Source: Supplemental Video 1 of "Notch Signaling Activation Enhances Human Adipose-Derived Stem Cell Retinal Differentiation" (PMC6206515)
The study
The authors culture human adipose-derived stem cells from abdominal fat with noggin, Dkk-1 and IGF-1, a treatment meant to direct them towards the retinal lineage, and test the effect of activating or inhibiting Notch signalling.

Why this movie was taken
It is a functional test of cells from the induction group at Day 24, grown on Matrigel; a separate movie shows the non-induced control. Cells were loaded with the calcium dye Fluo-4 AM (green, brighter when intracellular calcium rises) in HBSS without calcium or magnesium. Glutamate (1 mM) was added and confocal imaging began immediately, with a 20x objective. Single panel. The methods give one image per second for 5 min; the file has 252 frames, so how frames map to real time is unsure, as is whether any frames precede glutamate. No clock or scale bar is visible in the first and last frames.

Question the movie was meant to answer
Does Fluo-4 fluorescence in these cells change over the recording after glutamate is added, and if so in which cells, when and how?

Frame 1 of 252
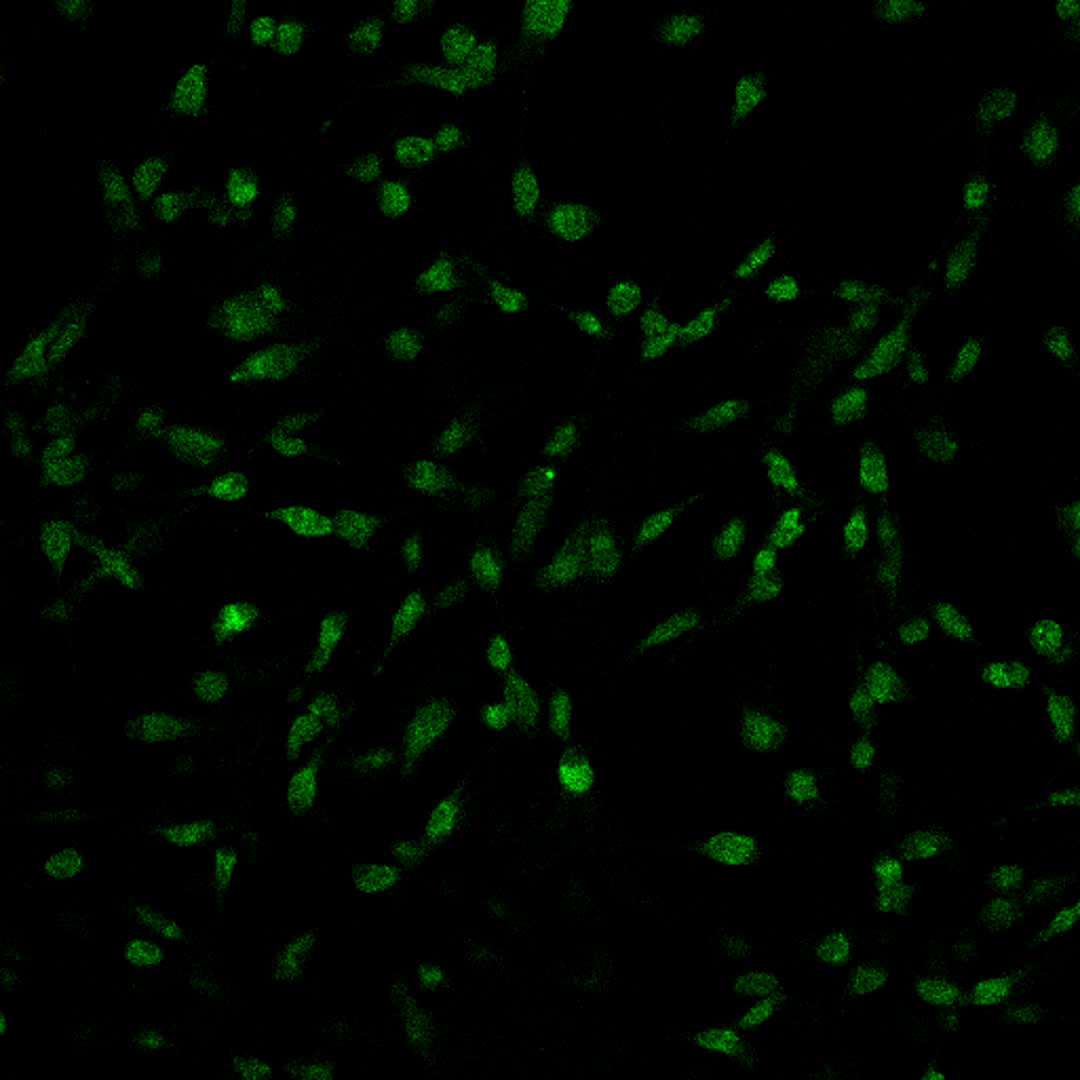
These are human fat-derived stem cells after 24 days of retinal induction, and the test is whether they have acquired a glutamate response. A cell that responds needs glutamate receptors coupled to calcium. In retinal neurons, ionotropic receptors admit cations, including calcium through some subtypes, while group I metabotropic receptors act through Gq and IP3 to release calcium from the endoplasmic reticulum. Pumps then return cytosolic calcium to rest. Because this bath has no added calcium, entry from outside should be weak, so any rise would more probably draw on internal stores, though residual calcium could contribute. Astrocytes and some stromal cells can also respond to glutamate, so a response alone would not prove neuronal identity.

At this point the cells look mostly quiet: Fluo-4 is low to moderate in nearly every cell, with no group or wavefront standing out. The population is mixed, from rounded bodies to spindles with short tapering processes, some touching in small chains and clusters. A few cells are brighter, and one elongated cell carries an intense spot at its end, perhaps compartmentalised dye. Fluo-4 is not ratiometric, so uneven loading or cell thickness could explain these differences. Since glutamate may already be present, this is a starting reference rather than a proven resting baseline.

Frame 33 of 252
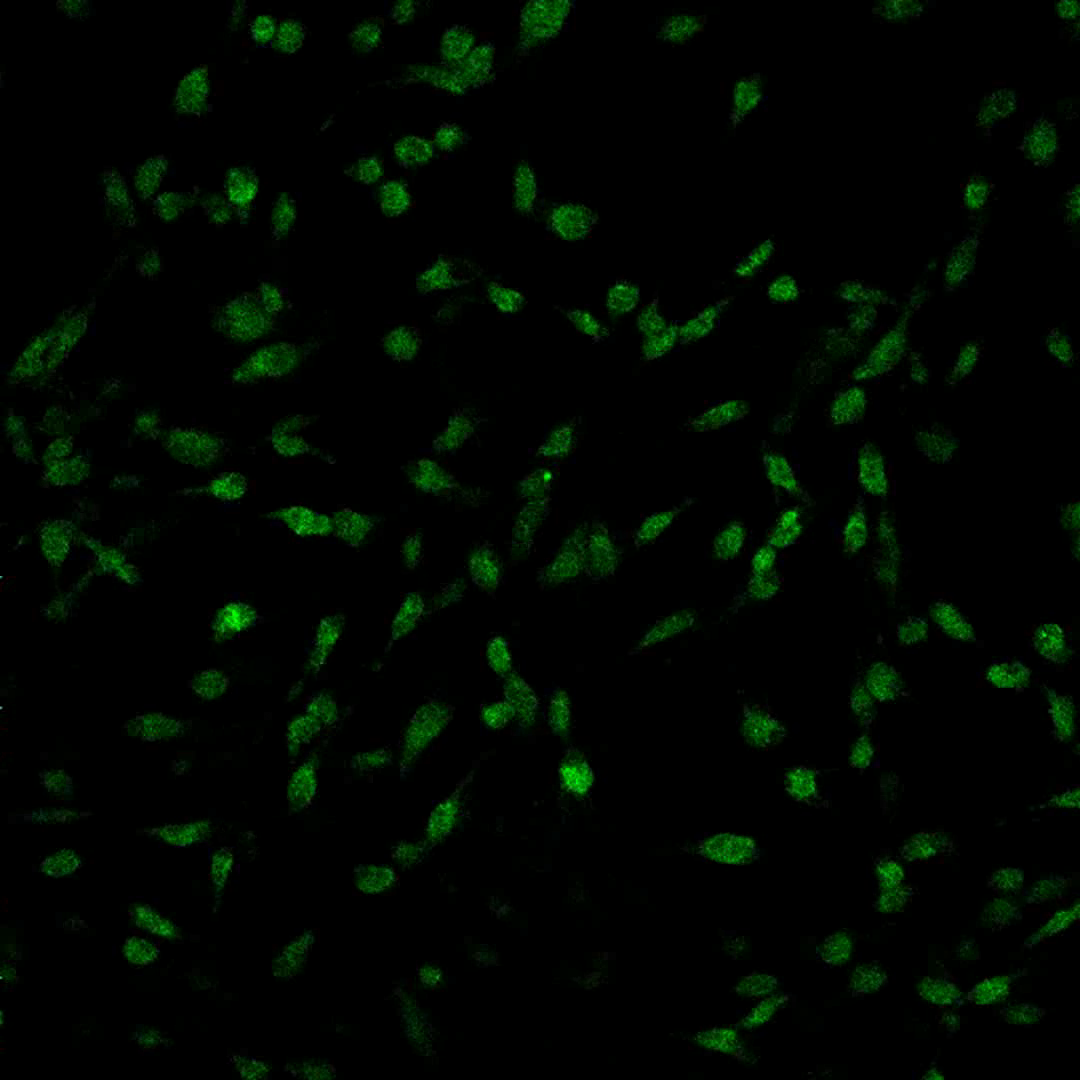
Almost none of the cells has mounted a visible calcium response over this interval. Fluo-4 stays close to its starting level in individual cells and in touching clusters, and no cell flashes or passes a rise to its neighbours. There is one clear exception: an elongated cell at lower left, dim at the start, roughly doubles its signal, mostly after frame 20, without a steep phase. A small cell toward the right also creeps up by about a third. These probably show slow calcium build-up in single cells, though a small focus shift could add to it.

The same few cells remain brightest, and the intense spot in the elongated cell near the centre persists. This favours stable differences in dye loading, cell thickness or resting calcium over brief transients, and fits trapped dye in the spot.

In cells with Gq-coupled glutamate receptors, store release usually begins within seconds of agonist binding. If one frame is about a second and glutamate has reached these cells, most are therefore not showing a prompt, strong response. Slow mixing, pre-glutamate frames, depleted stores in calcium-free bath, or a rise finished before recording remain possible, so this does not yet show that they lack receptors.

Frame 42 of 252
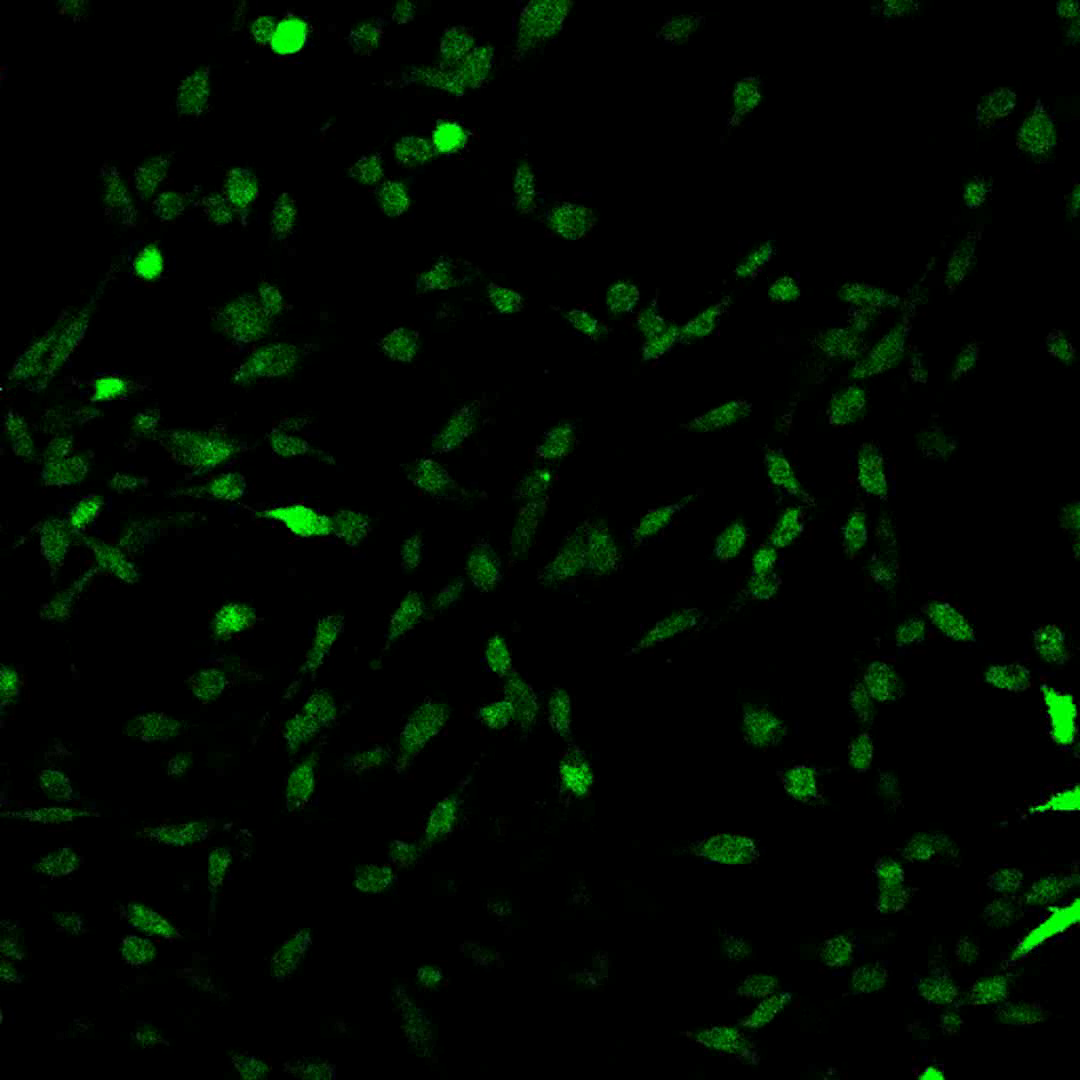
A minority of cells now raise cytosolic calcium steeply, the first full responses in the movie. About twelve of well over a hundred light up, starting around frames 38-39 with a few separate cells and recruiting others by frame 42. Each goes from near its starting level to apparent detector saturation within a few frames, and the earliest have not yet recovered. In one cell at the right margin, Fluo-4 brightens at one end before filling the body, so the rise probably spreads through the cytoplasm.

The first responders are not spread at random: all but one lie in the outer part of the field, along its left, right, top and bottom edges, although only about half of all cells do. This fits glutamate reaching the outer cells first, which would be uneven arrival and not a wave passed from cell to cell from one starting point. Touching partners mostly stay dim, which also argues against simple spread through gap junctions.

Such a steep rise in calcium-free bath fits regenerative IP3-driven store release, though the frames cannot exclude entry of residual calcium. Resting brightness does not predict response: one formerly faint cell fired while the brightest did not. The earlier quiet therefore did not mean all cells were unresponsive, although disturbance from adding solution could also trigger this.

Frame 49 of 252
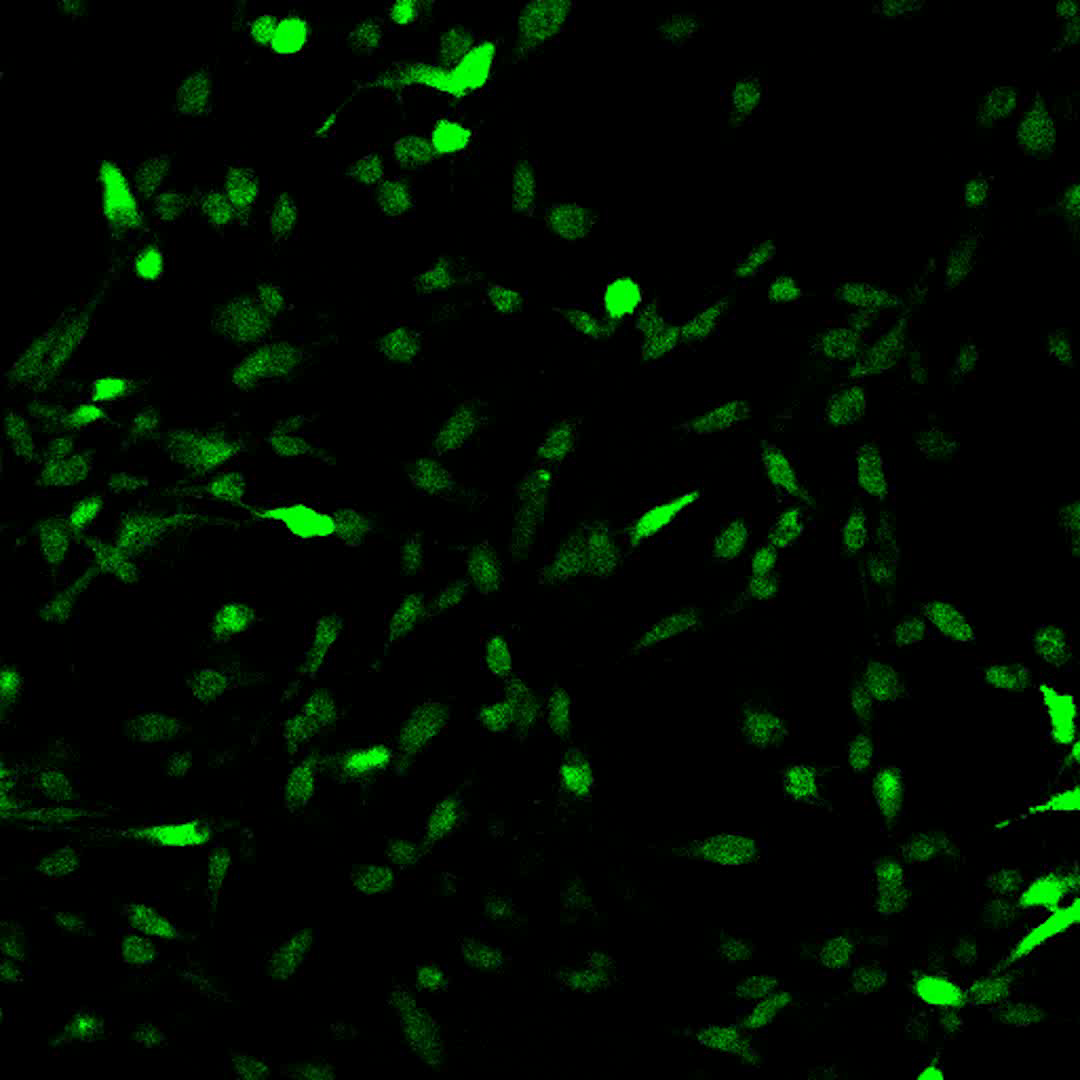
More cells are joining the calcium response while most early responders stay high: about fifteen new cells raise Fluo-4 between frames 43 and 49, more than doubling the responding group, though most of the population remains quiet. In one branched cell, calcium climbs first along its process, around frames 43-44, and fills the body by frame 47, which fits release spreading from store to store through IP3 receptors. Several distant cells then rise almost together by frame 49, including a rounded cell and a spindle near the centre and a formerly very faint cell nearer the right margin.

The central cells join only now, about ten frames after the first cells at the edges of the field. That order supports a shared stimulus arriving from outside, with each cell crossing its own release threshold, over relay from neighbour to neighbour. The quiet partner touching the early central-left responder supports this, although a neighbouring cell on its other side brightens modestly, so local coupling remains possible. Calcium has stayed high for several frames, probably because release still outpaces clearance, but saturation would hide any partial recovery.

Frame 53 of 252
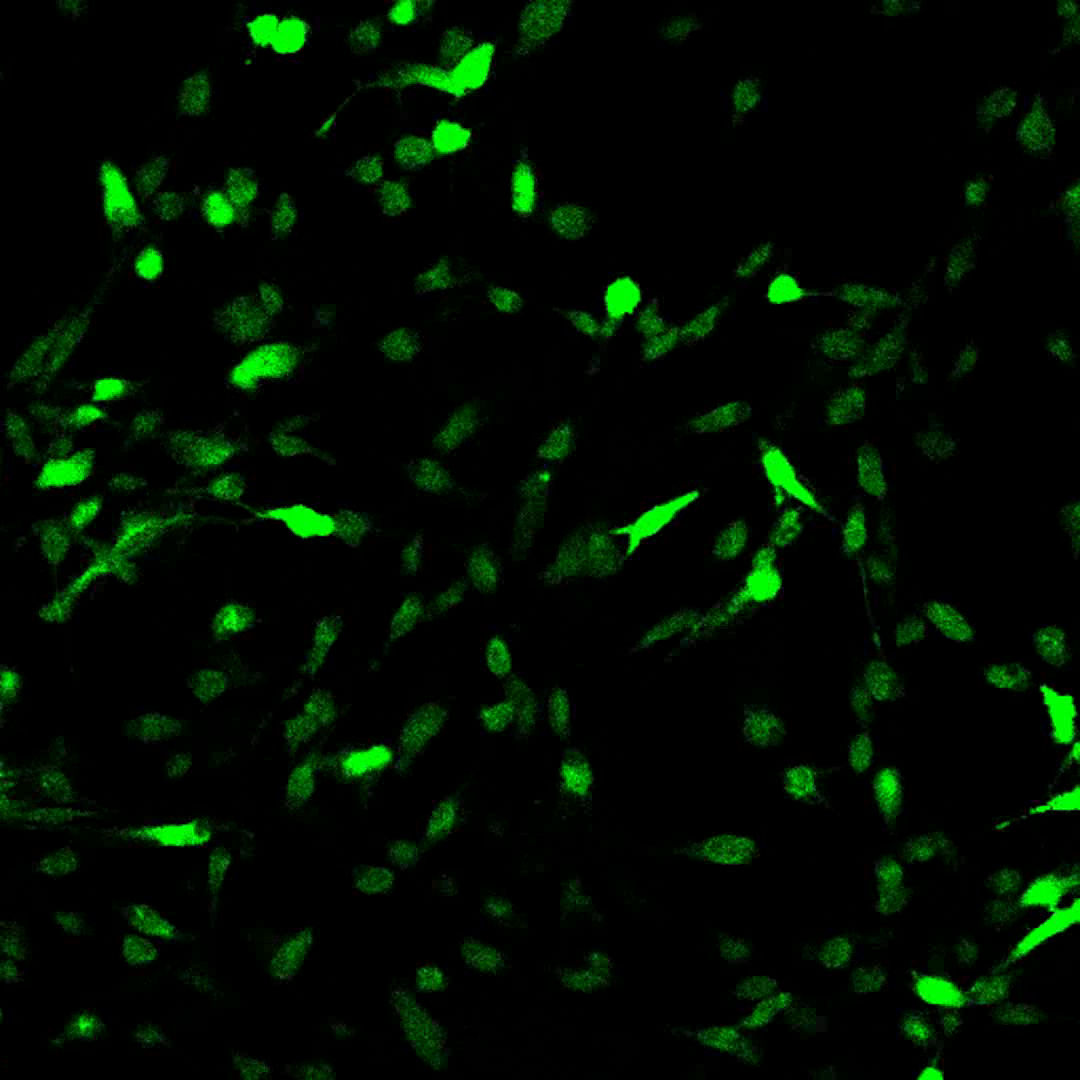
The calcium response is still recruiting cells, and those already raised show no clear recovery. About eight more cells raise Fluo-4, each climbing steeply within two to four frames: a rounded cell and a spindle right of centre from frame 50, then several others, including a rod-shaped upper cell, at frames 52-53. The rod-shaped cell brightens at one end first, again fitting release that spreads through the cytoplasm. As calcium fills the responders, thin processes become visible, including the forked end of the central spindle; these are probably existing extensions revealed by brighter dye, not new growth.

The evidence on coupling is mixed. The new spindle and a later responder below it are separated by cells that stay dim, arguing against simple relay, whereas a cell touching an early responder near the top now reaches saturation itself. Gap junctions or released ATP could explain that pair, as could its own delayed glutamate response. Variable receptor density and store sensitivity would probably produce such staggered onsets.

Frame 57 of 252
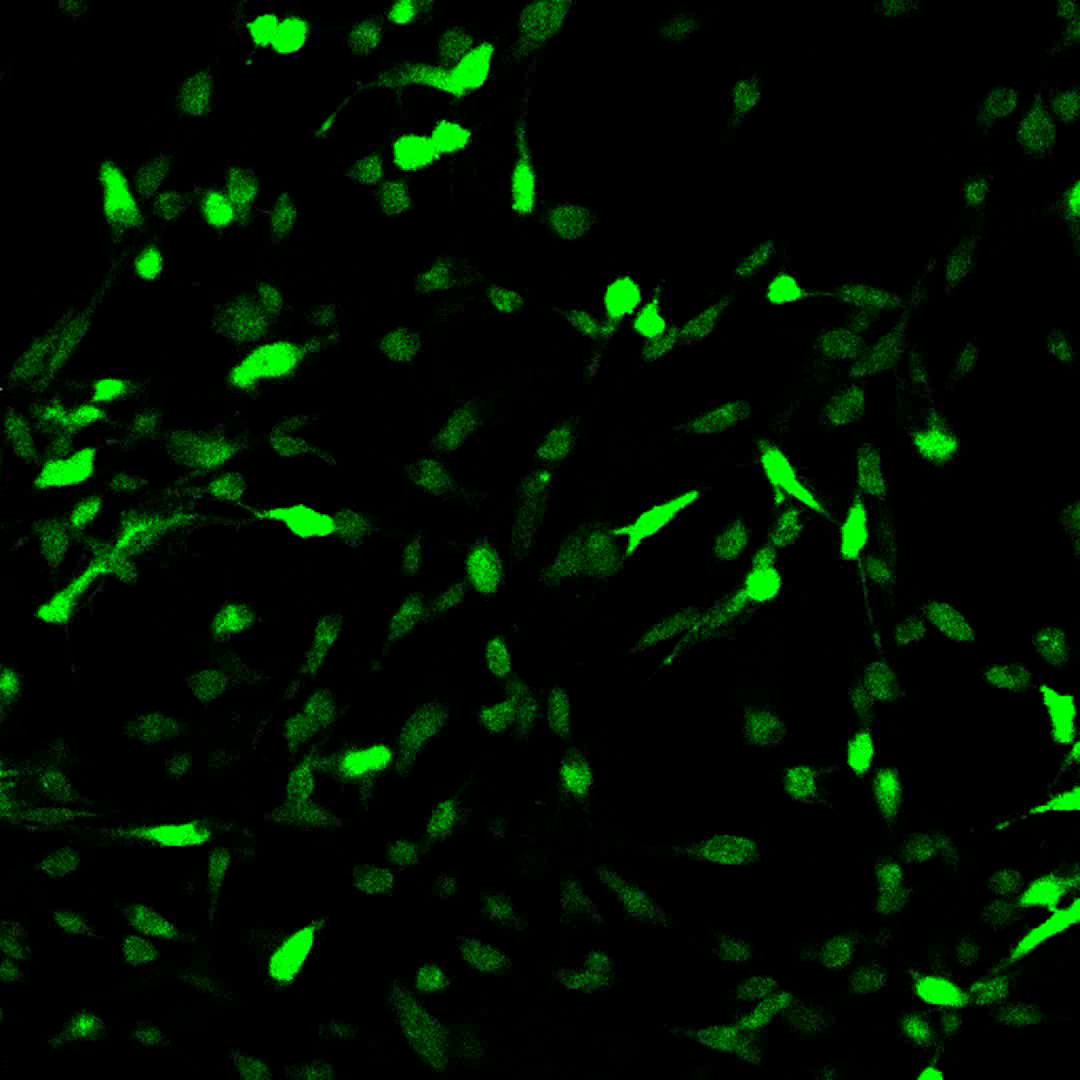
The calcium response keeps recruiting cells without visible recovery: about seven more raise Fluo-4 clearly, though most of the population stays quiet. Contact now looks more relevant than before. Three newcomers adjoin cells already high in calcium: one near the top, one beside the central rounded responder, and one at the tip of the right-hand spindle's process. All start rising by frames 54-55. This strengthens the case for local spread by gap junctions or released ATP, yet other neighbours of the same central responder remain dim, so any coupling must be selective.

Contact cannot explain everything. A solitary elongated cell at lower left goes from near its starting level to saturation between frames 53 and 55, and a formerly very faint cell toward the right margin rises from frame 55. These probably cross their own release threshold late. A few nearly invisible cells also emerge, and the rod-shaped upper cell's process becomes visible, probably as calcium rises in existing cytoplasm.

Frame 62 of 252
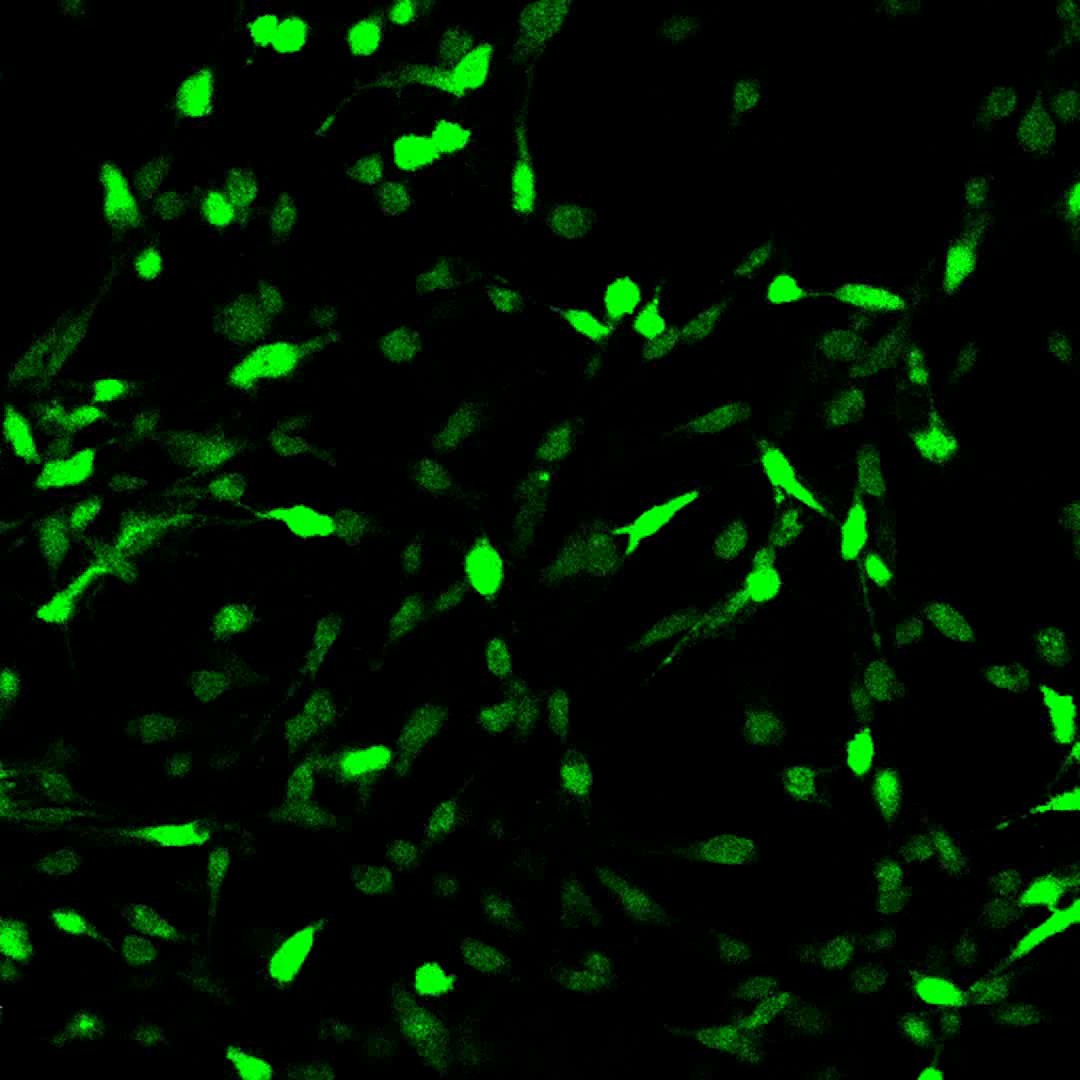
The calcium response is still recruiting: about a dozen more cells raise Fluo-4, and most saturate within one to three frames. A rounded cell near the centre completes its rise by frame 58, a small cell beside the right-hand spindle follows at frame 59, and several separate cells fire by frames 60-62.

One correction: a dim neighbour of the central rounded responder, which I took as evidence of selective coupling, rises at frames 61-62, so some quiet neighbours were only delayed. Another, further right, remains dim. A spindle meeting the process of an earlier responder also rises at frames 61-62. This lag could reflect slow IP3 diffusion through gap junctions or released ATP, but each cell could equally be reaching its own release threshold. Solitary cells at upper left and toward the bottom rise in the same interval, so contact is not required.

Early responders mostly remain high, but recovery has begun in one: the branched responder near the top has lost roughly 15% of its peak Fluo-4 signal, most plainly in its process. Pumps there are probably already outpacing release.

